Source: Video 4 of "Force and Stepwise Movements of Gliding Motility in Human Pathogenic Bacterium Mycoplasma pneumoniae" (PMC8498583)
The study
M. pneumoniae is a human pathogenic bacterium that binds sialylated oligosaccharides on host cells and can glide over surfaces using an organelle at one cell pole. The authors compare two strains, M129 and FH, by measuring pulling force with optical tweezers, binding to glass, and gliding.

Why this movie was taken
It is the FH strain part of the strain comparison; a companion movie shows M129. Cells in buffer with glucose were put in a tunnel chamber with glass coated with sialylated oligosaccharides, unbound cells were washed away, and the surface was filmed at 37°C. It is a single phase-contrast panel with no fluorescent marker; cells look dark on a grey background. No bead or laser trap is described for this movie. The file plays at 5 × speed; the real frame interval is not stated, and no clock or scale bar is visible. Whether the normal or the 10 × concentrated cell suspension was used is not stated.

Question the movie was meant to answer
Do bound FH cells move on the glass, what share of them, how fast, and along what paths?

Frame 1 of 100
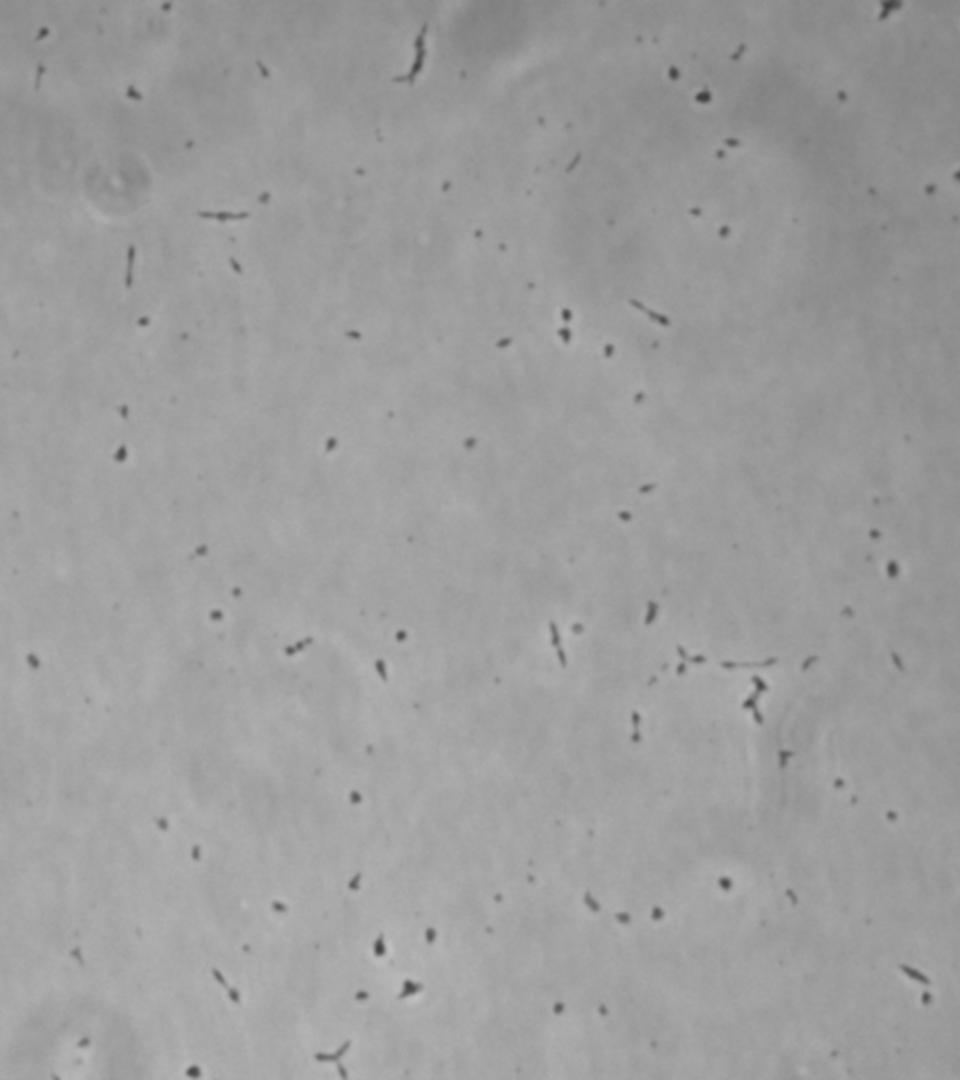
Mycoplasma pneumoniae cells sit on a glass surface coated with sialylated oligosaccharides, which stand in for the receptors of the human airway. This bacterium has no cell wall; an internal protein core shapes the attachment organelle at one pole. From other work, adhesin complexes of P1 and P40/P90 cluster on this organelle, bind sialic acid through P40/P90, and probably act as its feet (PMC7560827). Repeated binding, pulling and release would drag the cell forward, organelle first, with ATP from glycolysis as the likely energy source, which is why the buffer contains glucose. The movie will test how many bound FH cells glide, how fast and along what paths.

Here the FH cells are sparsely settled after the wash, mostly as well-separated individuals with room to move. Several have a dense body tapering to a thin end, which could be the organelle-bearing pole or a tail; the organelle itself, only 250–300 nm long (PMC8191905), is not resolved. Others are slender, with a swollen middle and two thin ends, or paired bodies joined by a fine thread, which could be dividing cells. A few form Y-shaped or branched groups, either unseparated daughters or aggregates. Cells that look round or faint may be oriented differently or held less closely to the glass. A single frame cannot yet tell gliding cells from merely attached ones.

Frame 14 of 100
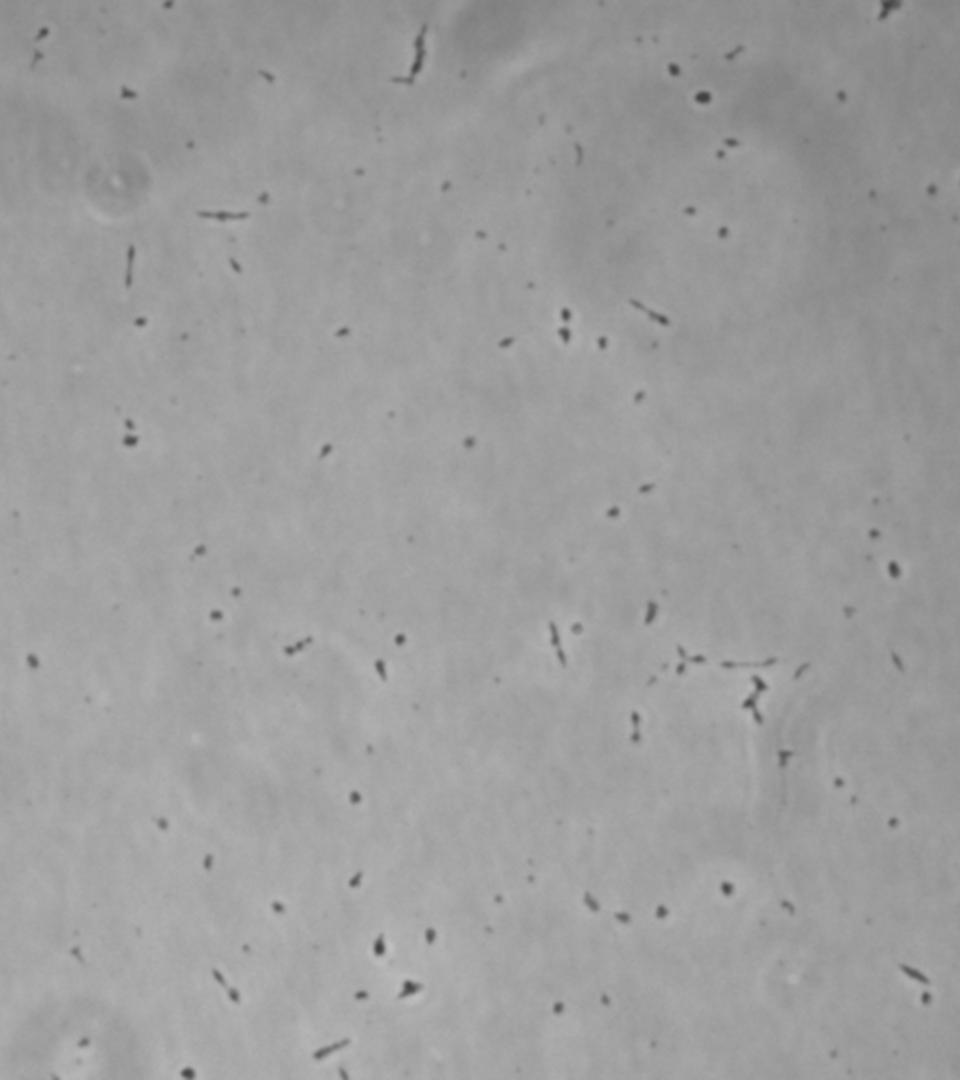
A minority of the FH cells glide, and most stay where they bound. Roughly a dozen cells shift by half to about one body length, in different directions, while close neighbours stay fixed, so flow or stage drift cannot explain it; each mover probably has its own working organelle. In at least two of them the tapered end leads, but in two others the dense end goes first with the thin end behind. Since this species glides toward its organelle in other work (PMC7560827), the thin end is probably the organelle pole in some cells and a tail in others. One dark cell swings its body sideways early on, then creeps on slowly as a neighbour approaches it. Other slender cells bend or turn with little net travel, probably because one part is held while another pulls.

The Y-shaped group also changes abruptly: between two frames, two arms straighten into a rod and the third is left as a separate piece nearby. A strained link probably gave way, which could be daughters pulling apart or an aggregate breaking up. Immobile cells may be held by bound adhesins that do not cycle, but the images cannot show this.

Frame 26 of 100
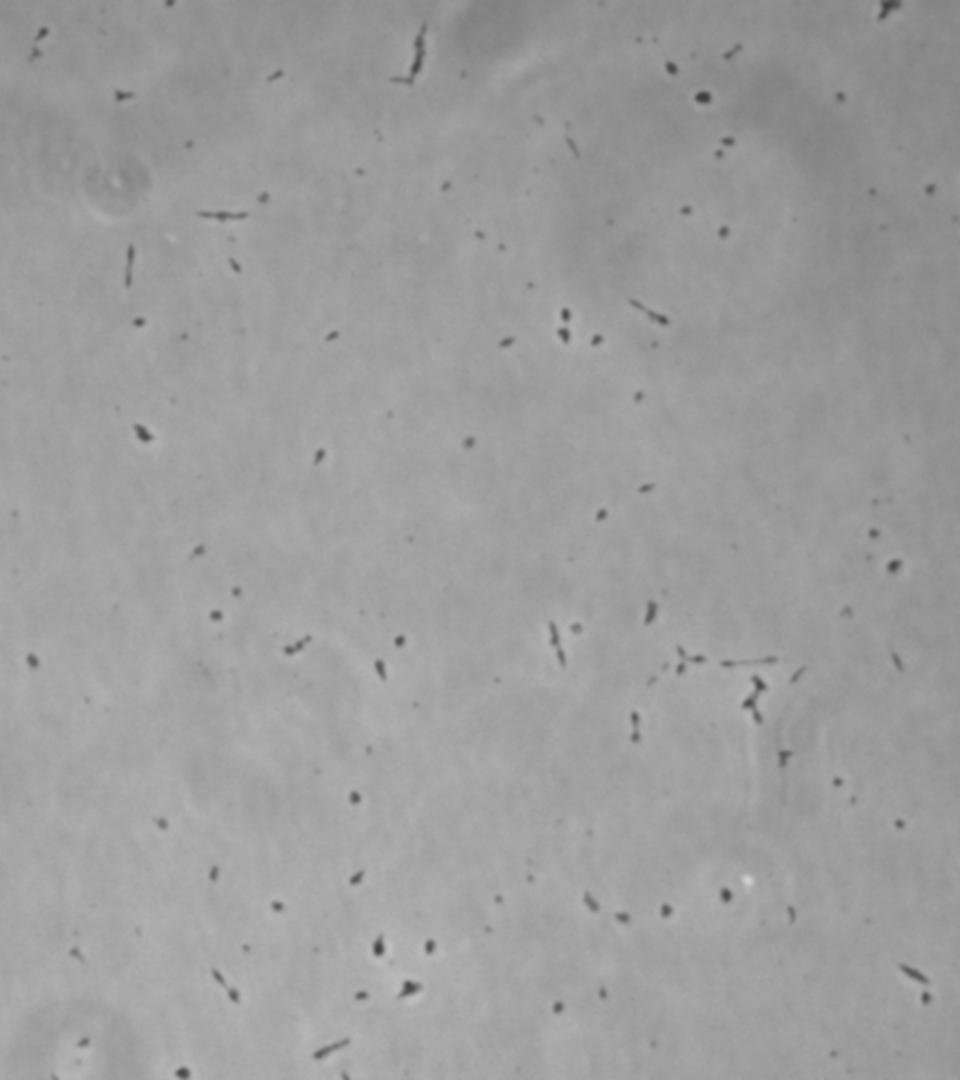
The same pattern holds: a subset of FH cells keeps gliding slowly, by up to about one body length over this interval, while most stay anchored. Two well-separated movers continue with the thin end in front, but at least two others still travel dense end first, so the leading, organelle-bearing pole cannot be read from shape alone. Other cells mainly turn: one short rod swings to a new angle, and a bent cell straightens as it shifts, probably because the pole finds new sialic acid sites while the rear holds or lags.

Two neighbouring cells meet early on, form one compact body, and then move sideways together. One may be towing the other, or both may be pulling; contact does not stop them.

The long, multi-bodied and branched forms barely move. They may carry several organelles pulling against each other, or simply more bound adhesins; the images cannot separate these. The rod left by the Y-shaped group makes no further break, while its freed third arm creeps about a quarter of a body length farther away, so that piece probably pulls for itself.

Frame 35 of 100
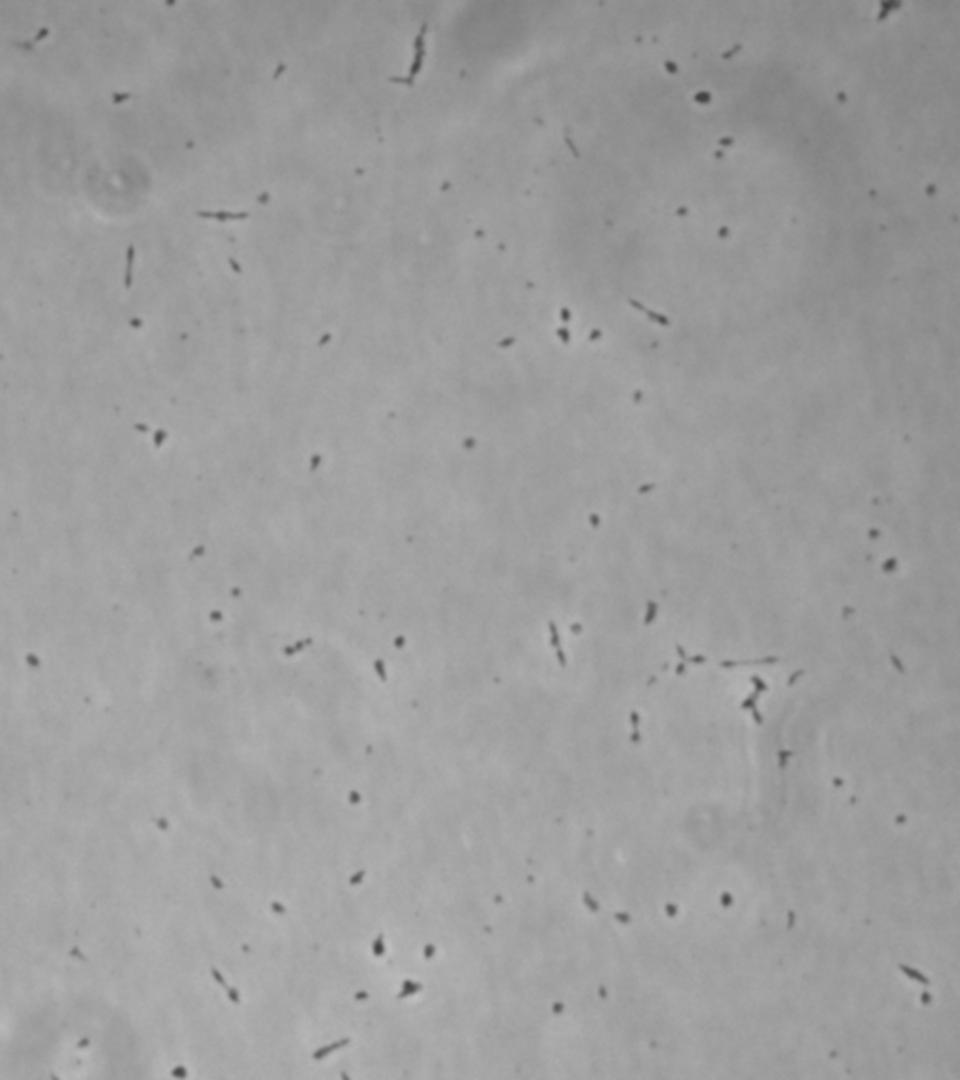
FH cells continue to glide in short, slow steps, and contact between them proves reversible. The two cells that had met and moved as one compact body come apart by about frame 31 into the same slender cell and darker cell, and the darker one ends up about a body length away. Because they arrived separately, this is not a division; their organelles probably pulled them along different paths.

At least three isolated cells advance by roughly half a body length, each nearly along its own long axis, which fits traction directed by one polar organelle. Others mainly reorient: one short cell swings steeper and another tilts over. Such turns probably let the pole sample new sialic acid sites, curving the paths.

Binding can also fail. A faint slender cell beside a tapered neighbour, after creeping close to it, blurs and jumps aside in a single frame at the end of the interval, far faster than any glider, so its hold on the glass has probably given way.

Most cells, including the long and branched forms, still hold their places, so strong attachment does not by itself produce gliding.

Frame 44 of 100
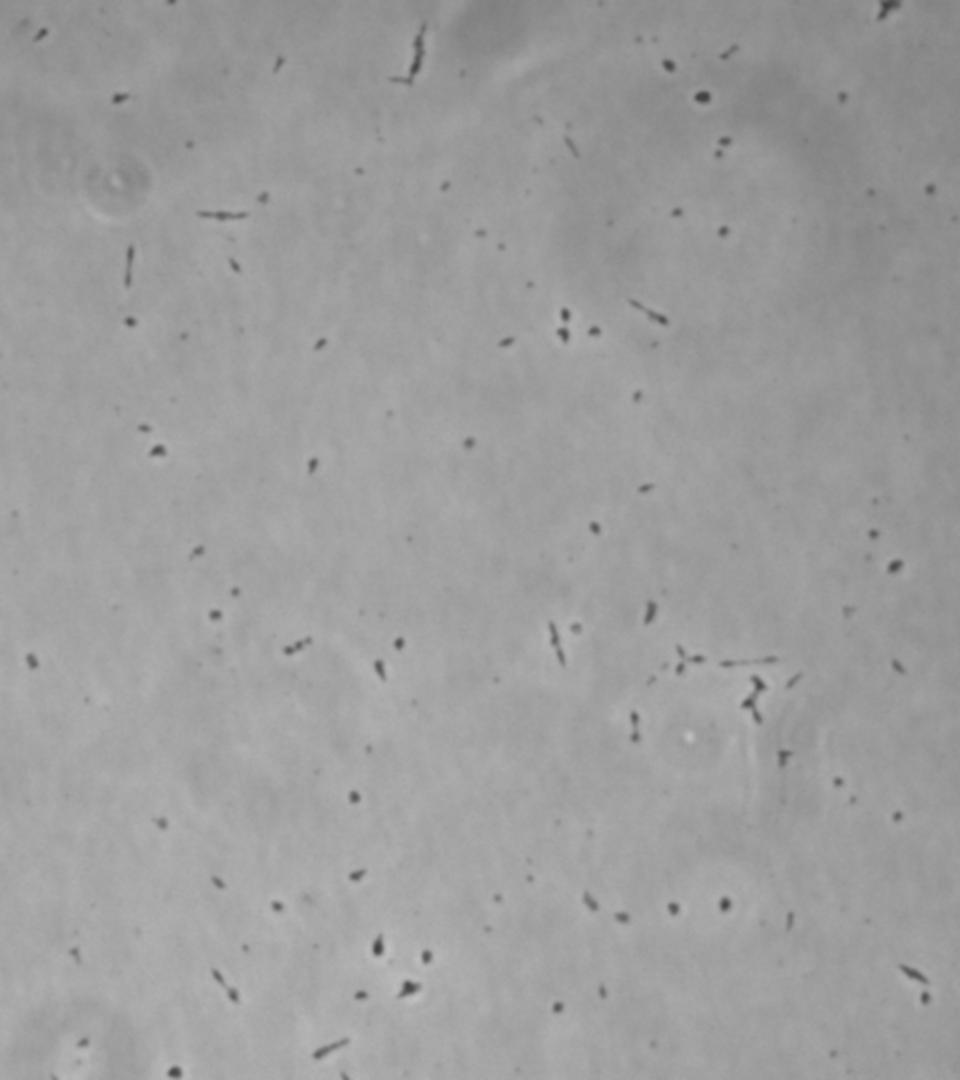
FH gliding continues at the same slow pace. Roughly a dozen cells shift by a quarter to about one body length, while most stay anchored. The farthest glider is the darker cell of a close pair, which pulls away from its slender partner and swings from upright to nearly flat as it goes. Its travel builds up gradually rather than in one jump, which fits many adhesins pulling in turn better than a single release.

Several isolated cells creep in different directions, so each probably runs its own motor. At least one follows its own long axis closely. Others mostly pivot, probably because the pole pulls sideways while the rest of the body holds. Such turns would redirect later steps.

The faint slender cell that jumped free of its place beside a tapered neighbour is now loose: it changes position and angle from one frame to the next and passes in and out of focus. That is tumbling in the fluid near the glass, not gliding, and it shows by contrast how smooth the bound cells' travel is. The long and branched forms and the linked two-body cells still hold their shape and place, so no further breakage or division is evident.

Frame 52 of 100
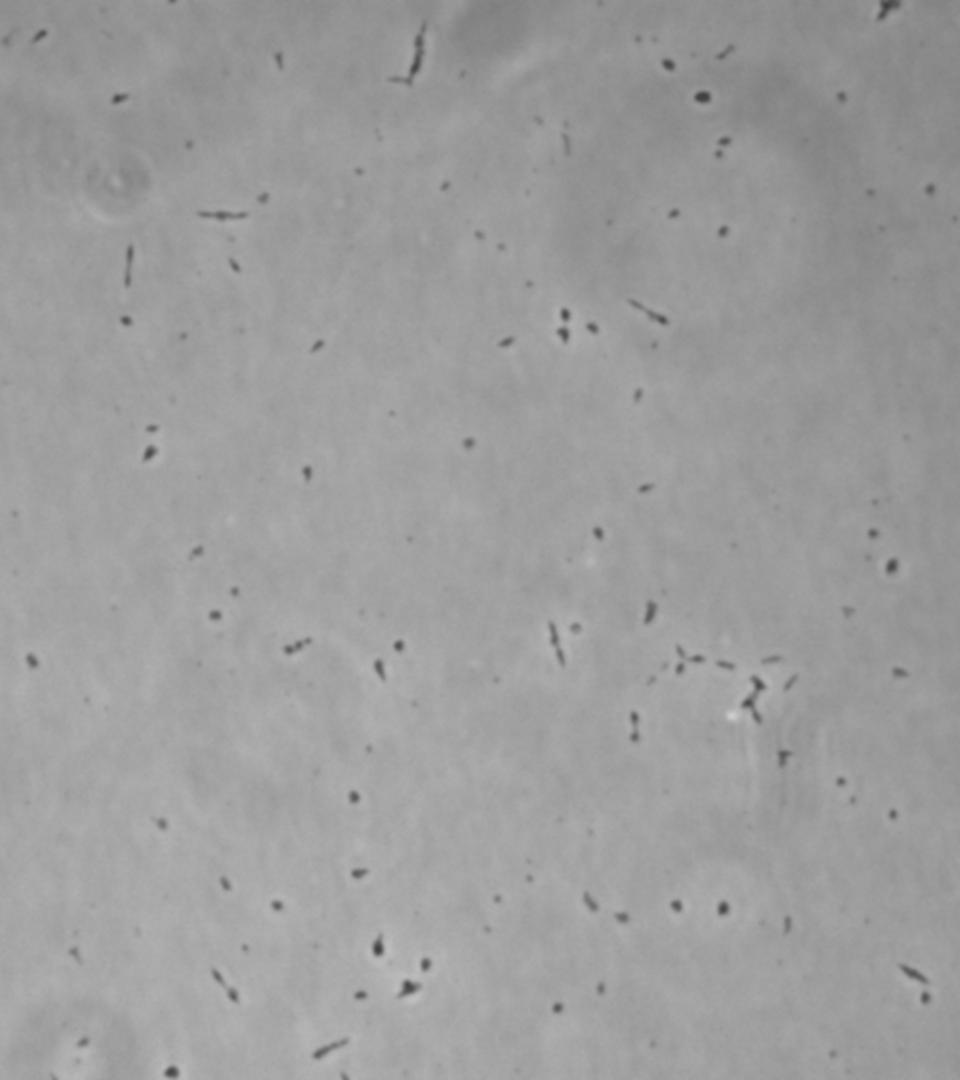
One of the long FH forms now comes apart. The slender rod beside the branched group, two bodies joined by a fine thread since the first frame, is continuous until about frame 46, then within a frame or two becomes two short cells with a clear gap where its thin middle had been. Both pieces end slightly farther outward than the rod's former ends, so the link was probably under tension, with a pole at each end pulling opposite ways until it snapped and drew back. This fits daughters using gliding traction to finish separating, as proposed for this species from other work, though two cells joined end to end could part the same way. It also suggests that some long forms stay put because opposing pulls balance. The different rod left by the Y-shaped group stays whole.

Elsewhere, a minority of isolated cells creep by about half a body length in different directions. One cell of a close pair swings from nearly flat to steep as it moves, and a slender cell turns upright, so turning still bends the paths. Most cells remain anchored.

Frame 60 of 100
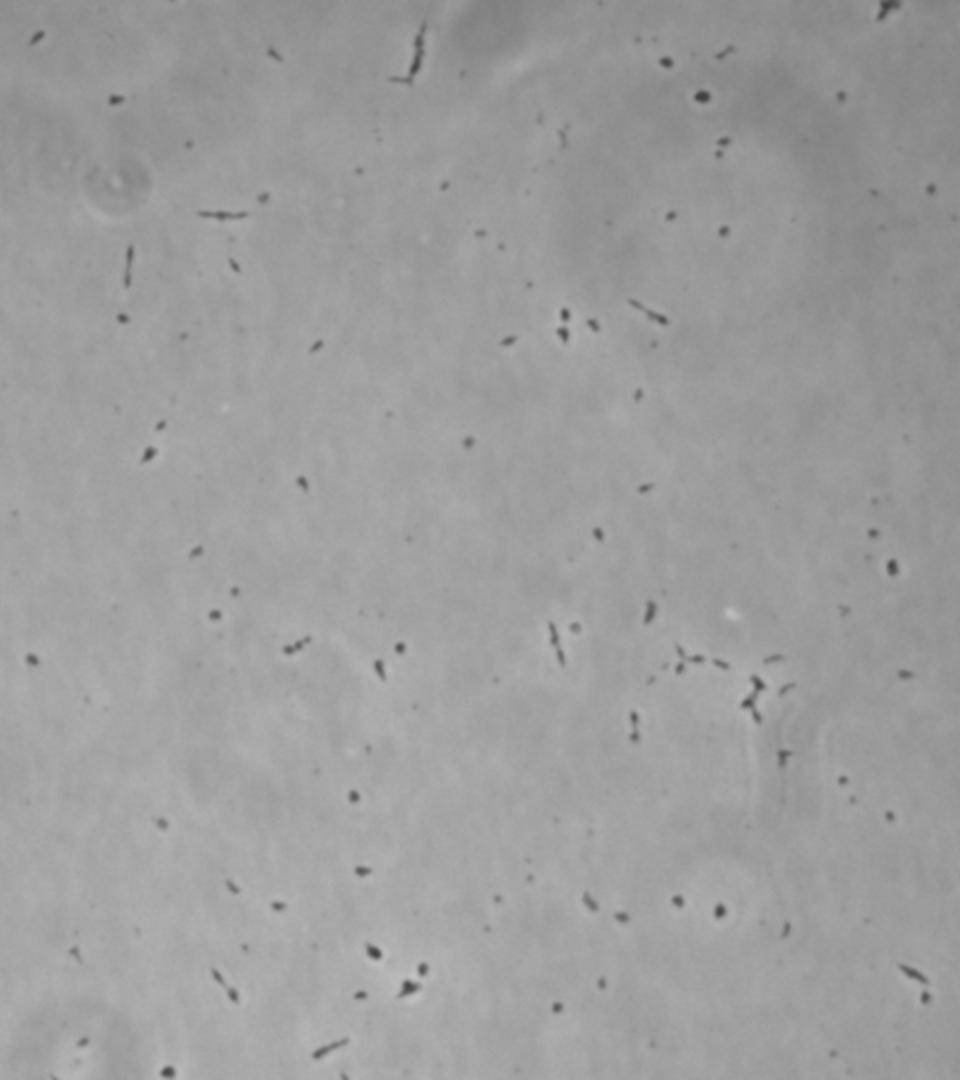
A minority of FH cells keep gliding slowly while most stay anchored. The two short cells left when the slender rod snapped now sit farther apart, mainly because the piece nearer the small three-armed group has moved on by about a quarter of a body length; the other has barely shifted. Elastic recoil should end soon after a break, so this slow further parting suggests that at least the first piece has its own active pole pulling outward.

Steering is clearest in a tear-shaped cell near the small clump: its thin end swings from upright to oblique over the second half of the interval while its dense body moves only a little. The thin pole is probably gaining new sialic acid holds off to one side as the rear stays attached. Elsewhere, one cell of a close pair turns and moves off by well over half a body length, leaving its partner nearly in place, and a few isolated cells pivot as they creep.

The loose, tumbling cell fades out of focus by about frame 57 and is gone, so some cells do leave the glass. The other long forms and the main branched group hold, without further breakage.

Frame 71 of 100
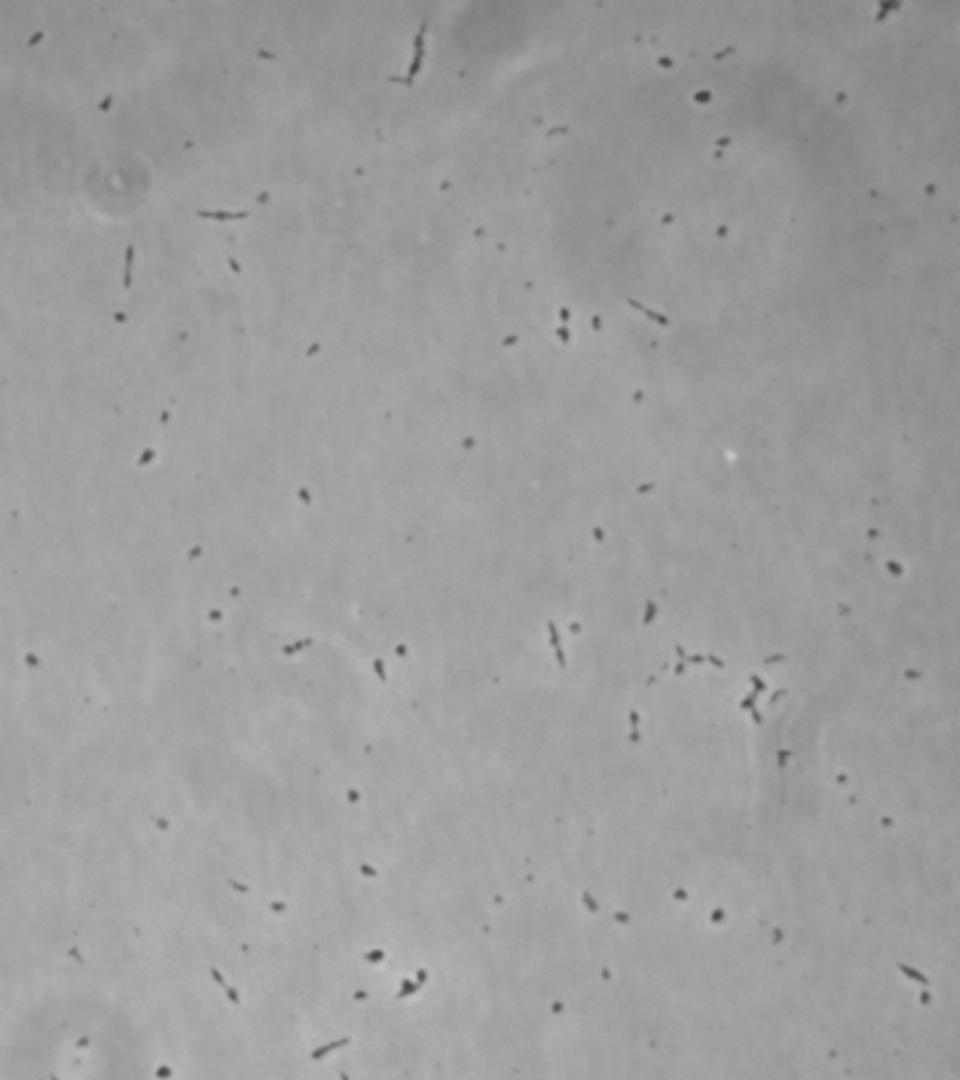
A minority of FH cells go on gliding by about half a body length or so while most stay bound, so the motors show no sign of running down. In one isolated tapered cell the dense body follows its thin end along the long axis, as expected if a polar organelle there pulls from the front; in another, the dense end goes first. In one close pair, the smaller cell turns upright and moves away while the larger stays nearly in place.

Turning is as common as travel: a slender cell swings from upright to an arched, flat pose, and the tear-shaped cell near the small clump carries its thin end on from oblique to flat. This fits a pole shifting to new sialic acid holds while the body lags, giving curved paths.

Cells also converge. One glider comes into contact with the small clump by about frame 66. The nearer piece of the snapped rod almost closes its gap to the small three-armed group. That movement is outward, away from its former partner, which strengthens the case that this piece pulls for itself; the other piece has hardly moved. The other long forms hold.

